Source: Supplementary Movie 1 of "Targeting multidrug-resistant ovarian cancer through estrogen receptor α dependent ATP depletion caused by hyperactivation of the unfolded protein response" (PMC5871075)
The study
The authors work with cultured human ovarian cancer cells that carry estrogen receptor alpha. They compare estrogen with BHPI, a small molecule that acts through the same receptor, and test their effects on cell signalling, stress pathways and drug resistance.

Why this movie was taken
To follow cytosolic calcium in live PEO-4 cells given 200 nM estrogen (17β-estradiol) in medium without added calcium (0 mM CaCl2). Cells are loaded with Fluo-4 AM, a dye that fluoresces more when calcium rises. One panel, false colour, from low to high calcium: purple, blue, green, yellow, red, white. In the matching figure the treatment is added at 50 s; the movie has no printed clock, and its frame interval is not stated. Scale bar 20 µm.

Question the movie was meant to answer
Does cytosolic calcium change in these cells over the recording, and if so, when, in which cells and for how long?

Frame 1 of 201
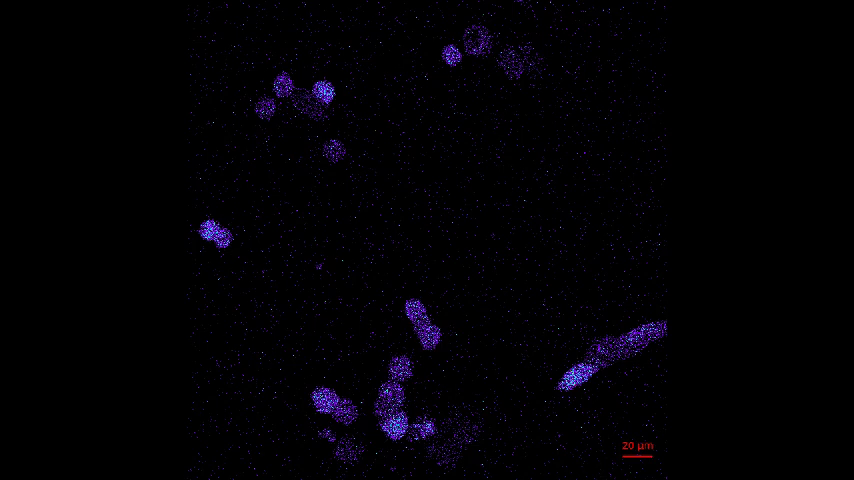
Most of these PEO-4 ovarian cancer cells appear to be near rest, holding cytosolic calcium low before the expected estrogen addition. In cells generally, ER pumps (SERCA) and plasma-membrane pumps keep free cytosolic calcium near 100 nM, thousands of times below the level in the ER lumen, so opening ER channels briefly can flood the cytosol. Estrogen receptor alpha is best known as a slow transcription factor, but in other work estrogen acting on it also rapidly activates phospholipase C gamma; the IP3 produced opens ER channels (PMC6013567). Because no calcium is added to the medium, entry from outside should be minimal, and any rise would point mainly to internal stores. Such a rise should be short-lived, since exported calcium could not be replaced.

Fluo-4 sits low in most cells, whether rounded and in small clusters or stretched out in the elongated group, but a few are about twice as bright as the rest: one tip cell of the elongated group, one cell of the distant cluster, the bottom cell of the column and one member of the isolated pair. One frame cannot say whether these carry more dye, lie thicker in focus, or already have raised calcium, because Fluo-4 reports intensity at a single wavelength. Each cell is best judged against its own baseline.

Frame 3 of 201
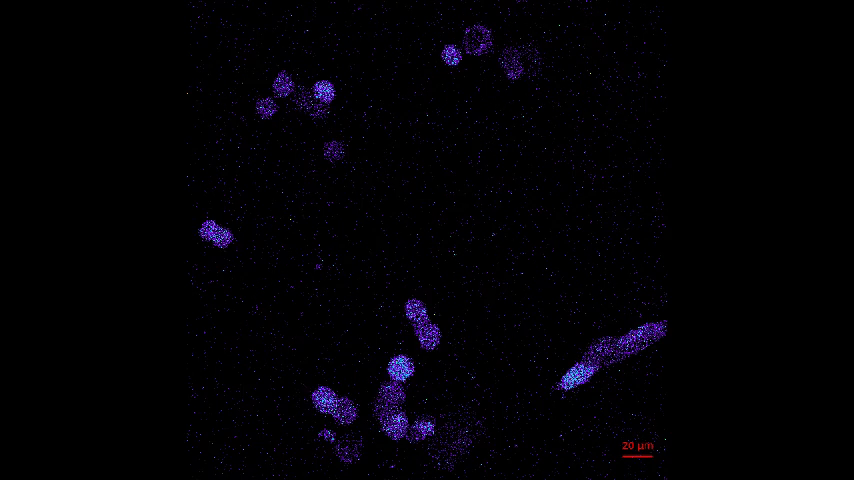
One PEO-4 cell, the round one at the top of the short column of touching cells, has raised its cytosolic calcium on its own. Its Fluo-4 signal climbs clearly above its frame 1 level across the whole cell body, while the cell pressed against it and the rest of the field stay near baseline. A focus shift would probably have altered its neighbours too, so a real calcium rise is the better reading, though later frames must show whether it lasts.

Only two frames have passed, so this probably precedes estrogen and is spontaneous activity; without a clock that cannot be proven. With no calcium added outside, the likeliest source is the ER, where a little basal IP3 can open a few receptors and the released calcium then opens more. The even rise suggests that release had already spread through the cell by this frame. The touching neighbour's silence argues against calcium or IP3 passing effectively between them so far.

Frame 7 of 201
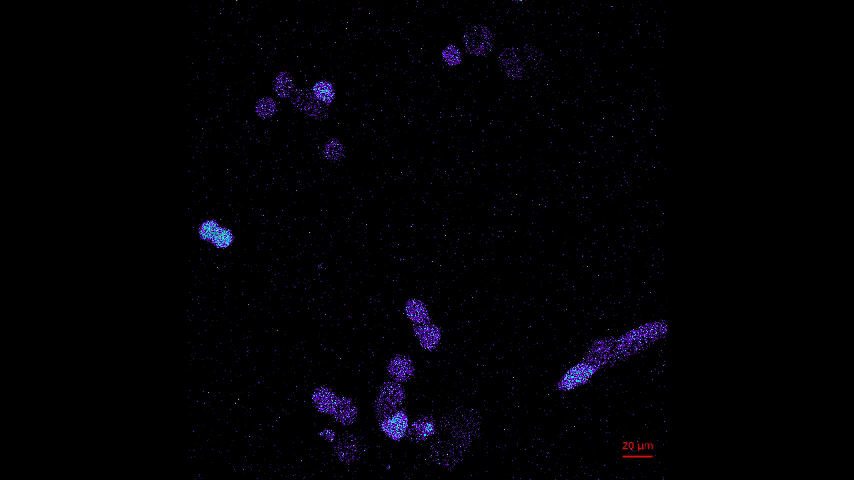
Single PEO-4 cells are producing separate, brief calcium pulses, and the first has now ended. The round cell at the top of the column stays high through frame 6, then falls to near baseline by frame 7, which supports a real transient over a loading difference. Its IP3 receptors have probably closed as high calcium inhibited them, while SERCA and plasma-membrane pumps cleared the cytosol.

Meanwhile, the isolated touching pair has raised its calcium, slightly at frame 5 and strongly by frame 7, throughout both cells. Their near-joint rise could mean coupling through gap junctions, or an incompletely separated division; coincidence is also possible. The bottom cell of the column also rises by frame 7, yet the cell between it and the top one stays quiet, arguing against a wave relayed down the column. Images repeat in pairs, so finer timing is lost. Most other cells hold near baseline, so this still looks like spontaneous store release, probably before estrogen.

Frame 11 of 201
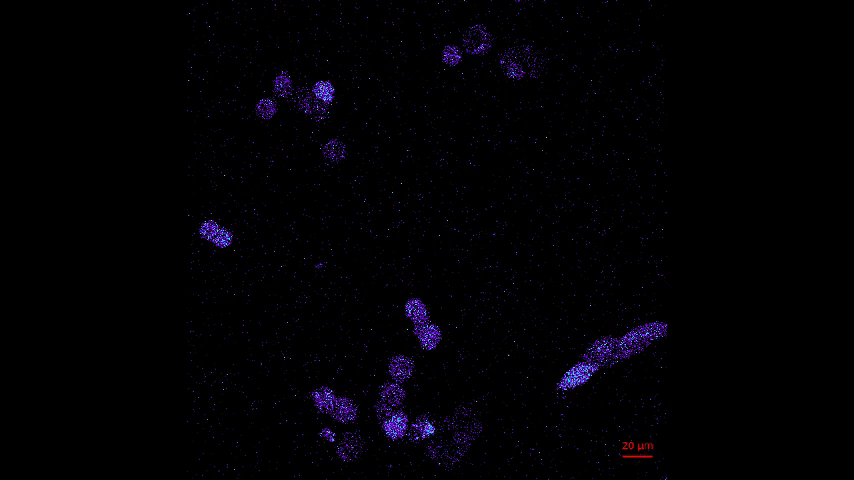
The touching pair is now clearing its calcium pulse, and both members do so together. Fluo-4 stays high through frame 8, drops sharply by frame 9 and declines more gently to frame 11, where the signal is only modestly above that of other cells. A fast then slowing fall is what pumps produce, because SERCA and plasma-membrane pumps work harder when calcium is high, though three distinct images are too few to fit a rate. The matched rise and fall strengthens the case for a shared signal or joined cytoplasm, without proving it.

The bottom cell of the column ends its pulse just as abruptly at frame 9, but settles only to the raised level it had before, as if a steady leak from its stores keeps calcium partly up. Its neighbour above never joined in. This suggests that each unit sets its own pulse, probably through its own IP3 level and store filling. The bright tip cell of the elongated group stays bright throughout, which could be heavier dye loading or calcium that is already raised. No other cell clearly starts a new rise, so nothing yet resembles a shared response to estrogen.

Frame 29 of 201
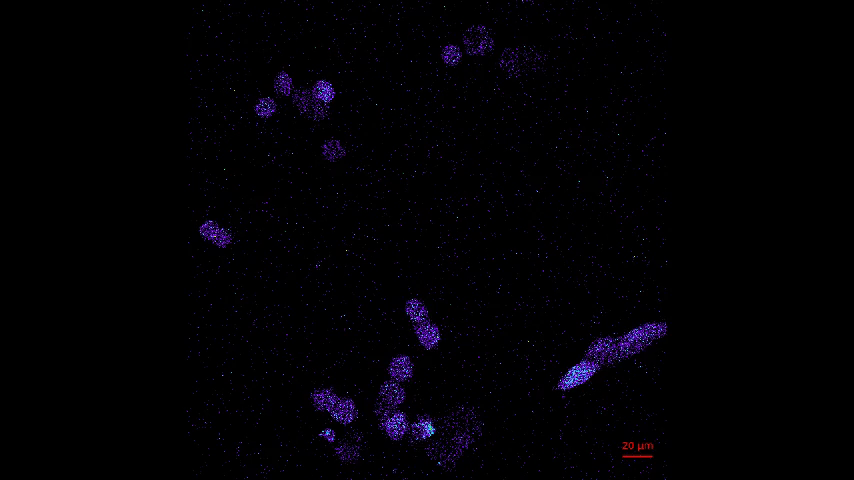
One member of the isolated pair, the inner one, fires a second calcium pulse entirely on its own. Its Fluo-4 signal climbs at frame 13, reaches at frame 15 about the height of the first pulse, and has mostly collapsed by frame 17, while its touching partner keeps falling to rest. A pulse this strong that does not cross the contact argues against joined cytoplasm; any gap junctions must pass too little calcium or IP3 to fire the neighbour each time. The short interval, about eight frames, shows that the inner cell's stores and IP3 receptors recover quickly even without added calcium outside.

The bottom cell of the column behaves differently: it stays raised and uneven until about frame 25, then starts to dim. Its IP3 receptors probably keep leaking calcium, or release small repeated puffs, so release and removal nearly balance for longer. The tip cell of the elongated group brightens somewhat to about frame 23 and then eases, which fixed dye loading would not do. The bright cell of the distant cluster slowly dims. Its small neighbour beside the column's bottom cell stays brightest along one edge, more likely dye in an organelle or a thicker region than a brief calcium release.

The first cell to pulse stays quiet. Nothing yet looks like a shared estrogen response.

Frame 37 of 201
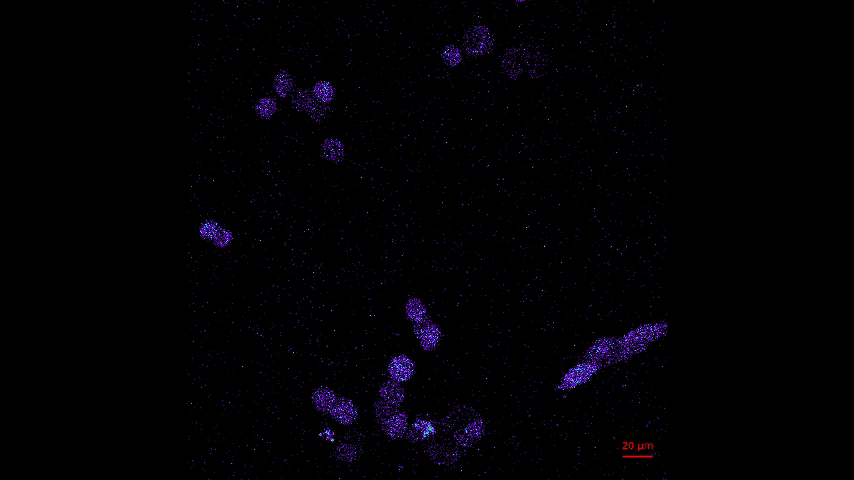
The bottom cell of the column finishes recovering its low cytosolic calcium by about frame 33, while calcium begins to creep up elsewhere. The first cell to pulse, at the top of the column, has been rising slowly and by frame 37 is clearly brighter, though well short of its first pulse. A gradual ramp before any sharp rise is what weak IP3 signalling gives while too few receptors are open to amplify one another; if so, its stores hold enough calcium to release again without added calcium outside. The outer member of the isolated pair also looks slightly brighter at frame 37, in one image only.

Within the broad, dim spread cell, an oval region brightens at frame 37, while the rest stays faint. This could be local release, calcium spreading into the nucleus, or a separate cell lying over it; later frames should tell.

Two cells that were bright from the start are losing signal: the tip cell of the elongated group and the bright cell of the distant cluster. Neighbours of similar shape do not fade with them, so both probably began with raised calcium that pumps are now clearing, although bleaching could add a little. Activity remains scattered, not a shared estrogen response.

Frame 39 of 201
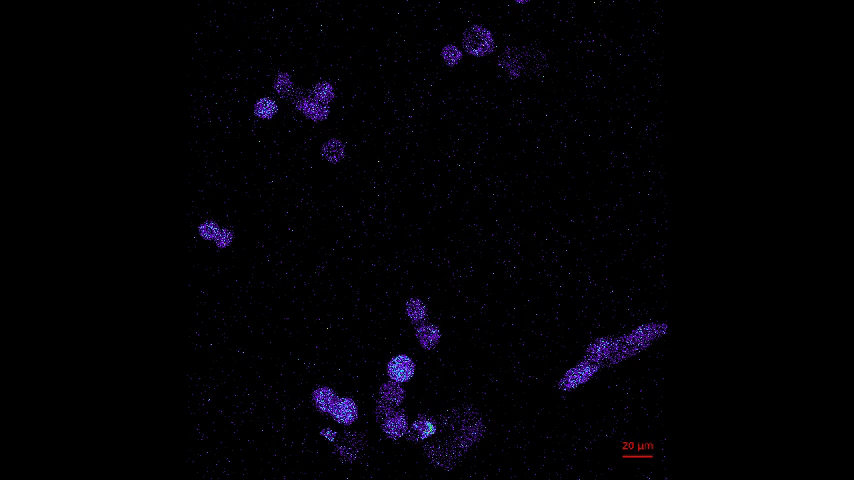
Several separate PEO-4 cells raise cytosolic calcium in one step at frame 39, the first change so far that spans the field. Fluo-4 rises in both members of the pair beside the column, further in the column's top cell, in a round cell and the spread cell of the distant cluster, in the column's bottom cell and in the large round cell. Cells this far apart cannot be coupled by contact, so a shared trigger is plausible: estrogen reaching them, or the mechanical stir of adding it, could have started IP3-driven store release. The timing cannot be checked without a clock.

A focus shift is a poor explanation, because the round cells keep their diameters and other cells do not brighten: the touching pair above the column and the far cell of the elongated group stay level, while the tip cell keeps dimming. The large round cell brightens mostly in a rim around a darker round area, probably its nucleus or a vacuole, so the rise is mainly in its cytoplasm. The oval seen within the broad spread cell remains bright, with its surroundings perhaps starting to follow. The isolated pair has not yet clearly changed; real calcium pulses should next decay cell by cell.

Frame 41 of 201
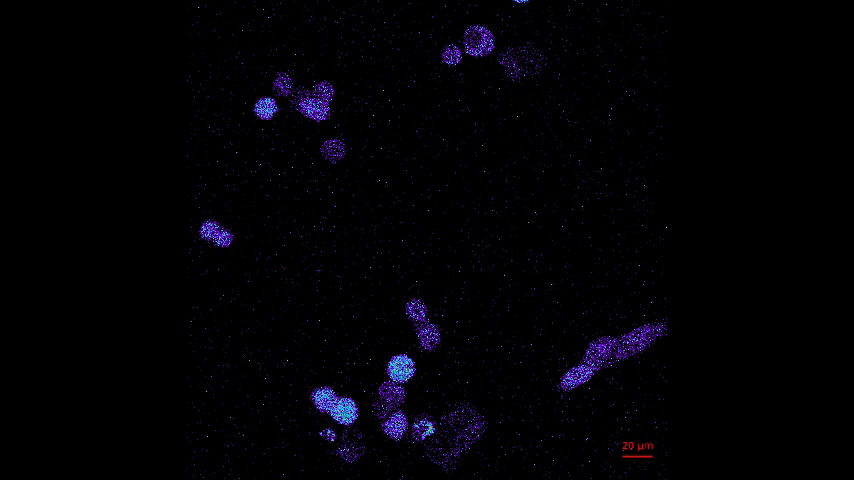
The shared calcium rise is still building and recruiting more PEO-4 cells. From frame 39 to 41, Fluo-4 climbs again throughout both members of the pair beside the column, the column's top cell and the round cell of the distant cluster, each now well above twice its resting level. It also rises further in that cluster's spread cell, in the large round cell and clearly in the column's bottom cell. The isolated pair joins too: both members brighten together, though far less than in their own earlier pulses. Store release is the best reading, since the cells brighten without changing size.

Stepwise recruitment in cells without contact fits a shared stimulus, such as estrogen driving IP3 production, though addition-related stirring, secreted ATP or coinciding spontaneous pulses remain possible. With no calcium added outside, the ER is the probable source; in MCF-7 breast cancer cells, estrogen also raises calcium in calcium-free medium, through IP3 receptors (PMC2906470). The response is unequal: the column's middle cell and the lone cell below the distant cluster show at most a slight rise, and the touching pair above the column and the elongated group do not rise. Receptor level, IP3 production or store filling may set how strongly each cell responds.

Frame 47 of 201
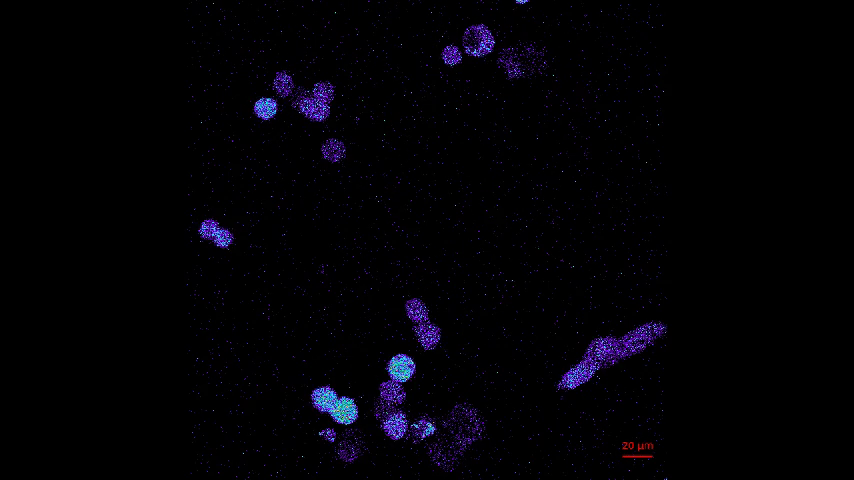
The responding cells are now holding raised calcium rather than firing a brief pulse, so release is roughly keeping pace with pumping, while weaker responders go on joining. Fluo-4 still climbs in the pair beside the column, most in the member nearer the column, and its partner stays lower, so any coupling between them does not equalise their calcium. The column's top cell rises a little further, then levels off. It has now been high since frame 39, longer than its first pulse, which suggests a more persistent drive, perhaps continuing IP3 production. Medium without added calcium can still hold traces, so slight entry cannot be excluded.

The distant cluster's round cell also stays high, while its spread cell begins to fade from about frame 45. The isolated pair holds a moderate rise. Smaller increases, about a third to a half above rest, now appear in the column's middle cell, the lone cell below the distant cluster, that cluster's upper cell, the small round cell beside the large round one, and the elongated group's middle cell; its tip turns upward again. The response is therefore widespread but graded, from several-fold to barely visible, and the touching pair above the column and the elongated group's far cell show no clear rise. Cells probably differ in IP3 production, store size or pump strength. Estrogen is a plausible trigger, still unproven.

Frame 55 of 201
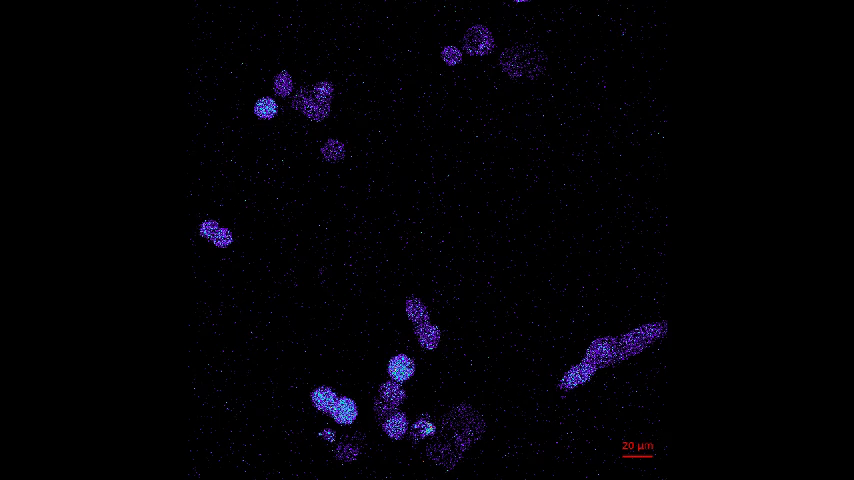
Calcium removal is now overtaking release in the strongest responders, so the shared rise has passed its peak without returning to rest. In the pair beside the column, both members lose Fluo-4 signal from about frame 49, the brighter one faster, so that they converge by frame 55. Pumps working harder at higher calcium could explain this convergence, as could slow exchange between the two. The column's top cell and the distant cluster's round cell dim less and remain clearly elevated.

This decline is much gentler than the isolated pair's drop at frame 9, so some release probably persists while IP3 falls, receptors inactivate or stores run down. With little calcium outside to sustain entry, a slow decay is expected.

Cells do not turn at the same moment. The isolated pair and the tip cell of the elongated group crest around frames 49 to 51 and then dim, the distant cluster's spread cell fades further, and the column's middle cell and the distant cluster's upper cell, both weak responders, are still at their highest. Staggered crests fit cells that share a trigger but each set the pace of their own release and clearance. Estrogen remains a plausible but unproven trigger.

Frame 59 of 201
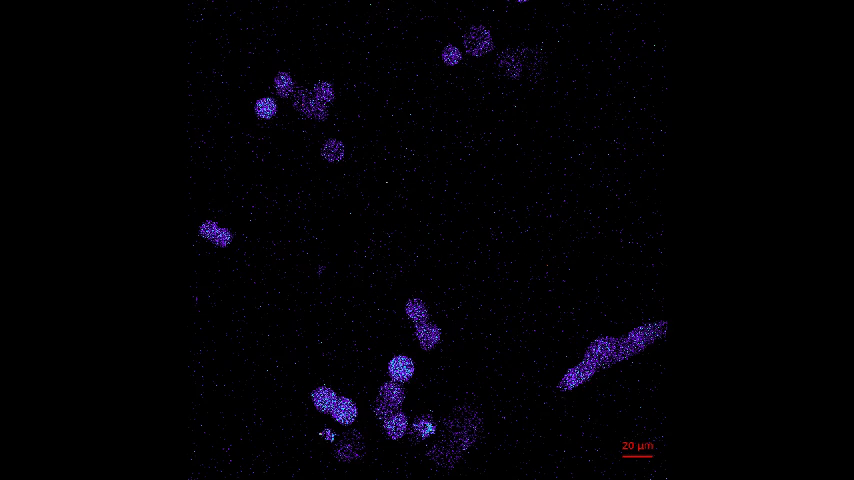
The responding cells keep clearing calcium, and pumping now exceeds release in nearly all of them. In the pair beside the column, both members lose Fluo-4 signal in small steps at frames 57 and 59, ending almost equal. The column's bottom cell also dims. The column's top cell and the distant cluster's round cell fall least among the strong responders and stay clearly above their resting level, so some release probably continues there, or their pumps are slower.

This gradual fall fits SERCA and plasma-membrane pumps outpacing waning IP3-driven release. The isolated pair and the elongated group's tip cell, which shared the rise at a lower level, come down alongside. Bleaching is unlikely to set the pattern, because the weakest responders, such as the lone cell and the upper cell of the distant cluster, hold their level while the strong ones fall, and the round cells keep their size. No cell starts a new pulse, so there is no sign yet of a second response to the presumed estrogen stimulus.

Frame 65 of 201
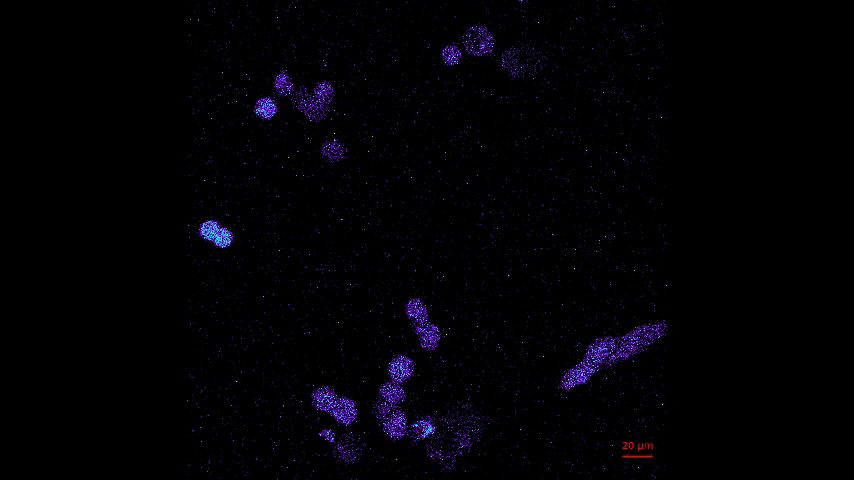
The isolated touching pair fires another strong calcium pulse. Both members brighten slightly at frame 63 and then steeply throughout by frame 65, while most other cells stay level or keep falling, so a field-wide change cannot explain it. The pair has therefore kept or recaptured enough calcium to release again without added calcium outside, probably through SERCA refilling its ER. The slow start and steep finish suggest self-amplifying release, with calcium helping IP3 receptors open.

This is the second time both members have pulsed strongly at nearly the same moment, although the inner one also pulsed alone at frame 15. Weak coupling that synchronises the pair only sometimes fits both facts, as does coincidence. Because the pair pulsed early and then took a moderate part in the shared rise, the repeat could be its own rhythm resuming, or that rhythm strengthened by extra IP3 from the presumed estrogen.

Meanwhile, the pair beside the column and the column's top cell keep dimming in steps, as expected if pumps still outpace release, though bleaching may contribute a little.

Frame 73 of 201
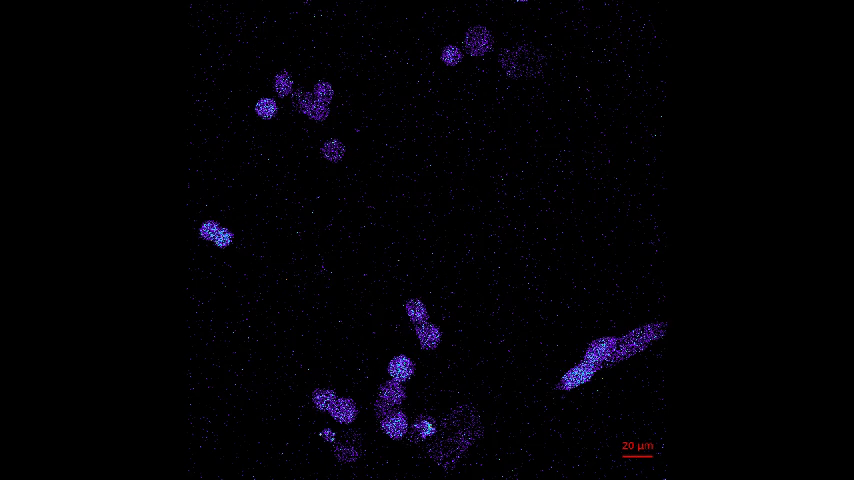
The elongated group's tip cell, which took only a small part in the shared rise, now raises its cytosolic calcium strongly. Its Fluo-4 signal climbs from about frame 69 to 71 and the adjoining middle cell follows one or two images behind, while the far cell stays low. This order could reflect calcium or IP3 passing through gap junctions, or simply staggered responses. A late estrogen response is possible, as is a spontaneous pulse.

The isolated pair's pulse peaks around frames 67 to 68, then both members dim, steeply at first, to frame 73. The fall is slower than after the first pulse, probably because release continues longer against the pumps.

Several earlier responders also turn slightly upward. The column's top and bottom cells brighten by roughly a fifth between about frames 67 and 73, the distant cluster's spread cell rises a little, and that cluster's round cell has a small bump ending by frame 73. Together with the pair and the elongated group, this amounts to a weak second episode in several separate cells, as if IP3 production or store refilling had briefly favoured release again. It also shows that bleaching alone does not set their trend. The pair beside the column does not join.

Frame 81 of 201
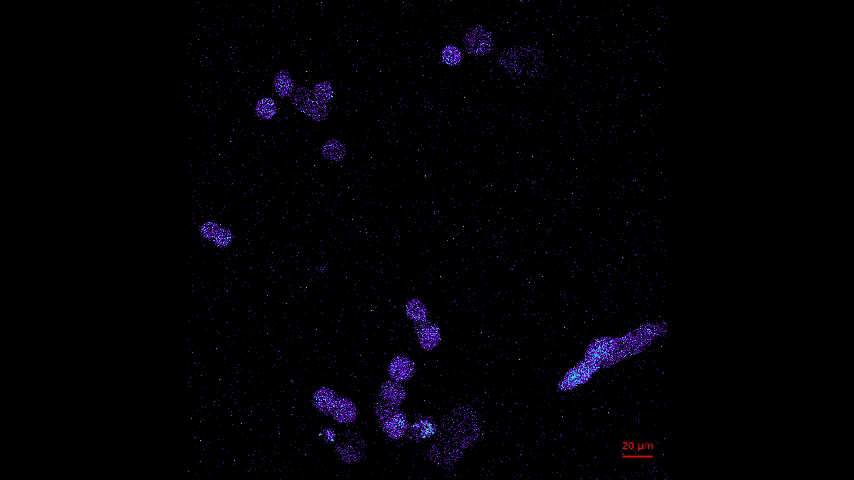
The isolated pair is ending this pulse, and its members again recover at slightly different times. Its outer member is already dimmer than its partner at frame 76, reaching baseline by about frame 78, while the inner one is nearly there by frame 81. This supports a trigger that both can share with separate clearance: each cell's SERCA and plasma-membrane pumps probably set its own recovery, while any junction is too narrow to equalise calcium.

The elongated group's tip and middle cells instead hold raised calcium through frame 81. The far cell shows no clear rise, so the signal appears to stop at its border. Their prolonged rise suggests that store release still nearly matches pumping.

The column's top cell and the distant cluster's round cell fall again, ending their small second rise, while the column's bottom cell stays slightly raised. The small round cell beside the large round one is instead starting to brighten. The elongated group's sustained signal argues against bleaching as the sole cause of the declines elsewhere. Activity is again cell by cell.

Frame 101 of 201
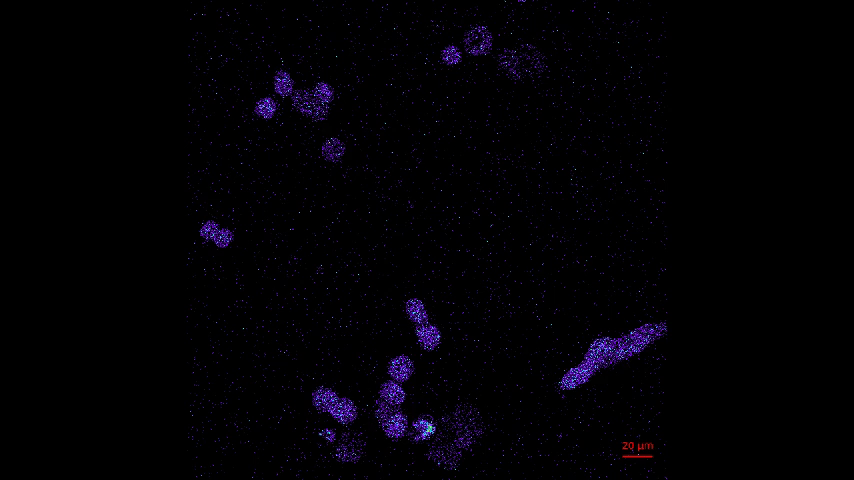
Another cell far from the elongated group, the small round one beside the large round cell, completes a calcium pulse of its own. Its Fluo-4 signal has been climbing gradually, peaks near frame 85 and returns to near baseline by about frame 91, while the large round cell next to it stays low. A slow climb, a short peak and a quick fall fit IP3 receptors gradually recruiting one another and then closing as pumps clear the cytosol. Coming well after the shared rise, it may be a late response or a spontaneous one.

The elongated group is clearing its rise. The tip and middle cells hold a high signal to about frame 91, then dim gradually to frame 101, as expected if pumps outpace fading store release. The far cell changes by little more than its flicker, so the three look alike at the end mainly because the other two have come down; passage of calcium or IP3 into the far cell is not supported.

The small neighbour of the column's bottom cell becomes slightly brighter along its bright edge. Fixed, uneven dye alone would not intensify, so calcium may be rising in a local organelle-rich region, or dye may be shifting. No second shared response is visible.

